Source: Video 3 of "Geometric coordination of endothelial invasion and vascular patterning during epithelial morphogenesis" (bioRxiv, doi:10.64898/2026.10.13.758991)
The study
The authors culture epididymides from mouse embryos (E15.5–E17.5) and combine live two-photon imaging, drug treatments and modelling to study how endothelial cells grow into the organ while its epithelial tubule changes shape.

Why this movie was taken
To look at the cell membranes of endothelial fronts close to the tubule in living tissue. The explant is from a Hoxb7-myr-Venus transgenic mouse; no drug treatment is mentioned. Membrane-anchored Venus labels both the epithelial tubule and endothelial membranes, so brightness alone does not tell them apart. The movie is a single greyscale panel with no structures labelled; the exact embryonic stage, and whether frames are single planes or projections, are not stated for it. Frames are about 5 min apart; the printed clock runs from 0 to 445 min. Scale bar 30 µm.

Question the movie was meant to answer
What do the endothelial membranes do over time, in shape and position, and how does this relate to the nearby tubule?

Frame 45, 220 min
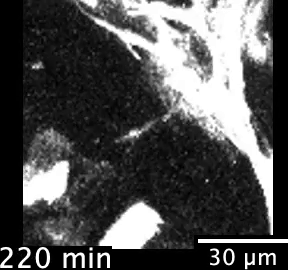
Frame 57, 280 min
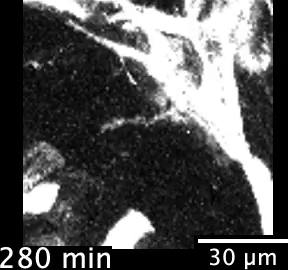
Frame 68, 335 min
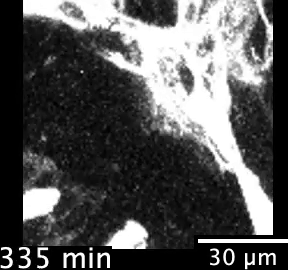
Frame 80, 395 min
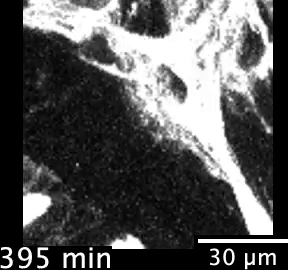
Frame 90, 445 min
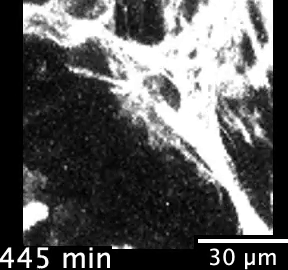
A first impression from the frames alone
A labelled piece and a later thick-tipped process travel along nearly the same track about an hour apart. Frames: a compact elongated piece lies beside the strand at 340 min, has moved roughly 10 µm along the opening by 355 min and is at the field edge by about 365 min. At 405 min a bright spindle-shaped piece appears at almost the same starting place. It moves in the same direction through 415 and 430 min, now with a visible thin stalk. The notes describe both events but do not link them. Inference: both may be thick tips of processes from one site using the same matrix fibre or guide, with the first stalk out of focus. Alternatively, the first may be a shed fragment or a separate small cell moving along a track. Repeated use of one path would suggest that the mesenchyme constrains where endothelial membranes go.

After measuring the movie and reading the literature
Two vessel protrusions run parallel, not same track
Two bright pieces of probable blood-vessel membrane seem to follow one path an hour apart, but once the drift of the tissue is removed the parts that can be followed run about 4 to 5 micrometres apart.

What cannot be tested comes first: this movie has one channel, unstated depth, no matrix label and no nuclear label. Whether a fibre guides these membranes, and even whether both are endothelial, is open.

Endothelial fronts put out thin processes that probe nearby tissue. On the side of the strand away from the tubule, the first reader saw a compact bright piece move down an opening at 340-365 min and a thick-tipped process do nearly the same at 405-430 min, and proposed one shared guide.

Both objects are real. The first moves about 8 µm in 15 min. A piece then sits at the field edge for half an hour; its identity with the first is probable but not secured. The second advances at about 0.45 µm/min with one fast step, reaches furthest at 420-425 min, then stalls and shortens.

The shared track is not supported where both can be followed. In raw pixels the paths are 0.6-1.8 µm apart, but the mesh drifts left and down between the events. Corrected against five separate reference regions, 15 of 15 offsets are 3.8-5.7 µm. The second object scatters by at most 0.57 µm about its own line and the objects are 1.6-2.7 µm wide. As a positive control, a third process in the same opening keeps to one line within 0.2 µm after correction, in 7 frames from 76 to 85, against 1.8 µm raw. The exits look different too. This meets the reader's own refutation condition, for the one pair of events available.

One measurement goes the other way. The piece at the field edge lies only 1.1-3.4 µm from the second object's extended axis. If it is the first object, the paths may converge further out, so a shared guide there is not excluded.

The similar heading is seen in both objects, a third process and the strand edge. Strand shape, tissue stretch or matrix could each produce it.

What the first object is stays open. No stalk is found in 5 of 5 frames 74-78, where the same score finds the second object's stalk in frame 85; nearer the strand the test fails its controls. Frames 69-70 look attached.

The paper reports such protrusions toward the tubule; Fig 3E shows the later spikes unmarked, and Fig 4 and the supplementary note do not treat paths. None of 3 other movies shows the event in the frames viewed. The nearest opened papers cover protrusion dynamics, fibre guidance in culture and vessel-sleeve reuse. A late thin process near the first lane is a weak lead without a measured chance level.

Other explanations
1. Same guide used twice: about 0.1. For: same heading; edge piece 1.1-3.4 µm from event 2's axis, about 10-14 µm along it, roughly where event 2's tip ends, so paths could converge distally (tip reach inferred). Against: 15 of 15 tracked offsets exceed a process width, the reader's own refutation condition.
The next two concern only what event 1 is, and are compatible with separate lanes:
2. Process tip with stalk out of plane or below display threshold: about 0.5. For: speed like event 2's (0.54 against 0.44-0.50 µm/min); frames 69-70 look joined to the strand.
3. Shed fragment or small labelled cell: about 0.35. For: no stalk in 5 of 5 frames 74-78 (ridge 4-15; controls mostly 6-14), while the same score finds event 2's stalk in frame 85 (145; controls 20 or less). Against the test: it cannot judge frames 71-72, where controls near the strand reach 57-86; event 2's own stalk in frame 82 (47) also falls inside its control range. Frame 72 has a weak ridge (28).
4. Noise or compression artefact: under 0.03.

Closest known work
Nearest: the source preprint (passages opened): same protrusions, with extension and retraction toward the tubule. What is left: that processes also appear on the far side of the strand, with similar headings; a small addition, n=1 opening.
PMC12702683 (opened): zebrafish brain tip cells extend and retract protrusions in various directions, then move directionally; no path reuse.
PMC8910162 (opened): endothelial filopodia and thicker protrusions (mean width 2.8 µm) in microscaffolds; discusses protrusions along micron-sized fibres. Fibre known there, not here.
PMC6863948 (opened): regrowing corneal vessels do not reuse empty basement-membrane sleeves, though it cites work where they did. Whole vessels over weeks.
PMC3655287 (not opened): disconnected endothelial segments. PMC9950420 (not opened): migrasomes; lead for the fragment reading only.

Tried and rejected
Raw-pixel comparison (misled by drift). Low-threshold segmentation (merges event 2 with the mesh). Stalk search close to the strand (controls as high as the signal). My earlier 'one in three' chance of lane overlap was a guess and is withdrawn. Gap to the strand edge (3.8-5.9 µm for event 1, 6.4-8.3 for event 2) agrees with separate lanes but is weak: the gap grows along each path and the fitted edge angle in frame 69 (95°) and 82 (81°) is affected by the local bulge and corner.

